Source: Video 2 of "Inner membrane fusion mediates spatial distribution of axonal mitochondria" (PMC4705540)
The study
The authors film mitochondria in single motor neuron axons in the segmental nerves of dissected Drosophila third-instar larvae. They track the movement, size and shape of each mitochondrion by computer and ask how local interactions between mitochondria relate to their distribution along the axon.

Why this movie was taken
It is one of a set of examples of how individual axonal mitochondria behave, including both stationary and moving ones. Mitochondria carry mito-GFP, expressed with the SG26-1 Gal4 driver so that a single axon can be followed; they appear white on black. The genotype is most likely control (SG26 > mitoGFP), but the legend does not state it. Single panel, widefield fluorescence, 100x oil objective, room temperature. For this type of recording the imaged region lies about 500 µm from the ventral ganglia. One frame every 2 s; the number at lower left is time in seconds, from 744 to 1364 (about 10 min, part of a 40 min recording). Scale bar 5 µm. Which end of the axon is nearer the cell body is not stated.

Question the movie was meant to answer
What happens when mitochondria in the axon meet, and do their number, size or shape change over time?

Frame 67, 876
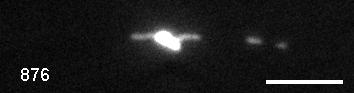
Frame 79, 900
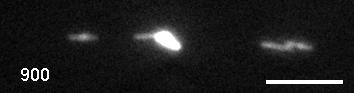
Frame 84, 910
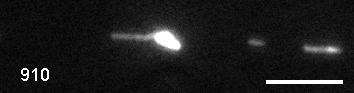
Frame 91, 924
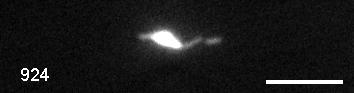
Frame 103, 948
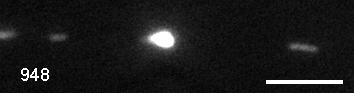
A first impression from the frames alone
Dim mitochondria contact a far brighter one for minutes without visibly gaining matrix GFP: a natural mixing test. Seen: the anchored body saturates, yet travellers that overlap it leave about as dim as those arriving, such as the 1.9 µm rod at 900 versus 938. The docked process also stays dim for most of 864-1346. Established: after full fusion, soluble matrix GFP normally spreads along a mitochondrion within seconds. Inference: the brightness contrast gives one marker some power to detect exchange, and it argues against full matrix continuity in most contacts. The earlier notes treated transient exchange as invisible. Very small transfers, a very thin tubule that looks dim because of its small volume, or poorly mobile GFP remain possible.

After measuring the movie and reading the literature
Dim mitochondria stay dim beside a bright one
In 5 of 5 passings that could be followed, thin mitochondria left a very bright one about as dim as they came, but thickness alone could make the bright one bright, so this does not show that they failed to share their contents.

The first reader saw dim mitochondria touch a saturated stationary one and leave dim, and took this as a natural test of matrix mixing. The sight is real; the test is weak. The decisive checks (unclipped data, bleaching, a fusion-deficient control) cannot be run on these files.

In 5 of 5 crossings that could be paired, integrated GFP changed by x0.85 to x1.16; the rod named by the reader went from about 15k to 17k at equal length. Three rose by 12-16% and two fell, so a small transfer and uneven illumination both remain possible. These passings last about 15-30 s. Only the docked process stays for minutes, and its flux per column ranges from 510 to 1050, highest late, near the body's halo.

What does dimness say about continuity? Mixing makes concentration equal, not brightness per length. The body is clipped throughout. Fits to its unclipped flanks put it at roughly 5-16 times a typical rod's flux per length, with a diameter of about 0.5-1.3 um. A rod of 0.1-0.15 um radius with the same GFP concentration would look just as dim. A few-fold concentration difference is also possible, and would then exclude complete mixing in these five. The file cannot decide.

The bleaching movies do better. In S6 a bright rod touching a bleached mitochondrion fell from 34.1k to 13.2k while its partner rose from 10.4k to 30.7k, with a steady sum, half-way in about 4-6 s. The donor dims in place, so this is not a swap. Afterwards the optically attached tail was about four times dimmer per column than the body (303 against 1275): a dim process can follow a genuine exchange. Whether the tail was still continuous then is not proved; it kept fading and had separated by frame 180.

In S6 and S7, 17 of 18 contact episodes on three bleached mitochondria gave no gain beyond +15%. A fourth, scored as fused in S7, did gain and is outside that count. The movies were selected by the authors, so this is no rate. In S5, 1 of 1 rod scored as fused and divided kept its GFP, which also fits no fusion at all.

The paper labels the process here as fused by 1288 s, from a 0.12 um2 size gain. Its dimness neither confirms nor refutes that. Abrupt recovery on passing is in the paper, and contact without matrix mixing is known (PMC3981180).

Verdict: dimness confirmed in 5 of 5 crossings, 'minutes' true for one process only, inference not supported by this movie; cause untested.

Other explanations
A. Real concentration contrast and no full matrix continuity in most contacts (the reader's view). For: 5 of 5 crossings without a large gain; 17 of 18 episodes in S6/S7. Against: the concentration contrast in this movie is unmeasurable, and 2 of 4 bleached mitochondria in S6/S7 did gain GFP. About 25% as the reason for the dimness here. That most passings are non-fusing is likely (about 70%) but rests on other, selected movies.

B. Process and body are one continuous mitochondrion. For: body saturated area falls as the process lengthens, frames 123-150 (rho -0.90); the paper calls them fused by 1288 s. Against: weaker over 96-150 (-0.62) and reversed over 227-311 (+0.42); area also follows focus and passing rods. About 50%, untested.

C. Immobile matrix GFP. Against: 1 of 1 exchange measured in S6 completes within about 14 s. Under 10%; a pool immobile only in this body is untested.

D. Small transfer. Three of five crossings rise 12-16%, two fall 7-15%. Not excluded below about 15%.

E. Position swap instead of exchange in S6. Against: donor dims in place while acceptor brightens in place. Under 5%.

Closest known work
Nearest opened: PMC4705540 (source), same axons. It tests matrix mixing by bleaching, which creates the concentration contrast this movie lacks. Left as new: only a count of crossings with unchanged brightness at a clipped body, which does not bear on mixing.
PMC3981180 (opened at matching passages): contiguous HeLa mitochondria couple electrically without exchange of matrix paGFP; paGFP reached maximal area in 2 s. It also cites Liu et al. 2009 transient fusion with soluble matrix exchange (not opened). Same idea, contact without mixing, with a proper photoactivated marker; different cells.
PMC3368829 (opened at matching passages): mitoKaede in cultured spinal motor neurons, complete mixing within 18 hours for soma-marked mitochondria (abstract); not single passings.
PMC3359327 (abstract only): fusion-fission patterns in HeLa and MEF.

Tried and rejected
Halo above the body as an unclipped proxy for its GFP: follows focus and passing objects (about 11-20 grey levels), not usable. Body area against process length as a continuity test: signs disagree between intervals. Clipped-profile fit for concentration: radius poorly fixed, only a flux range is usable. A sixth crossing (right-to-left, out at frames 245-250) was dropped because its arriving partner could not be identified. The pair of rods arriving at frames 26-50 was dropped because they overlap a stationary rod. Searches for a paper counting axonal contacts without matrix exchange found none; titles and abstracts only.

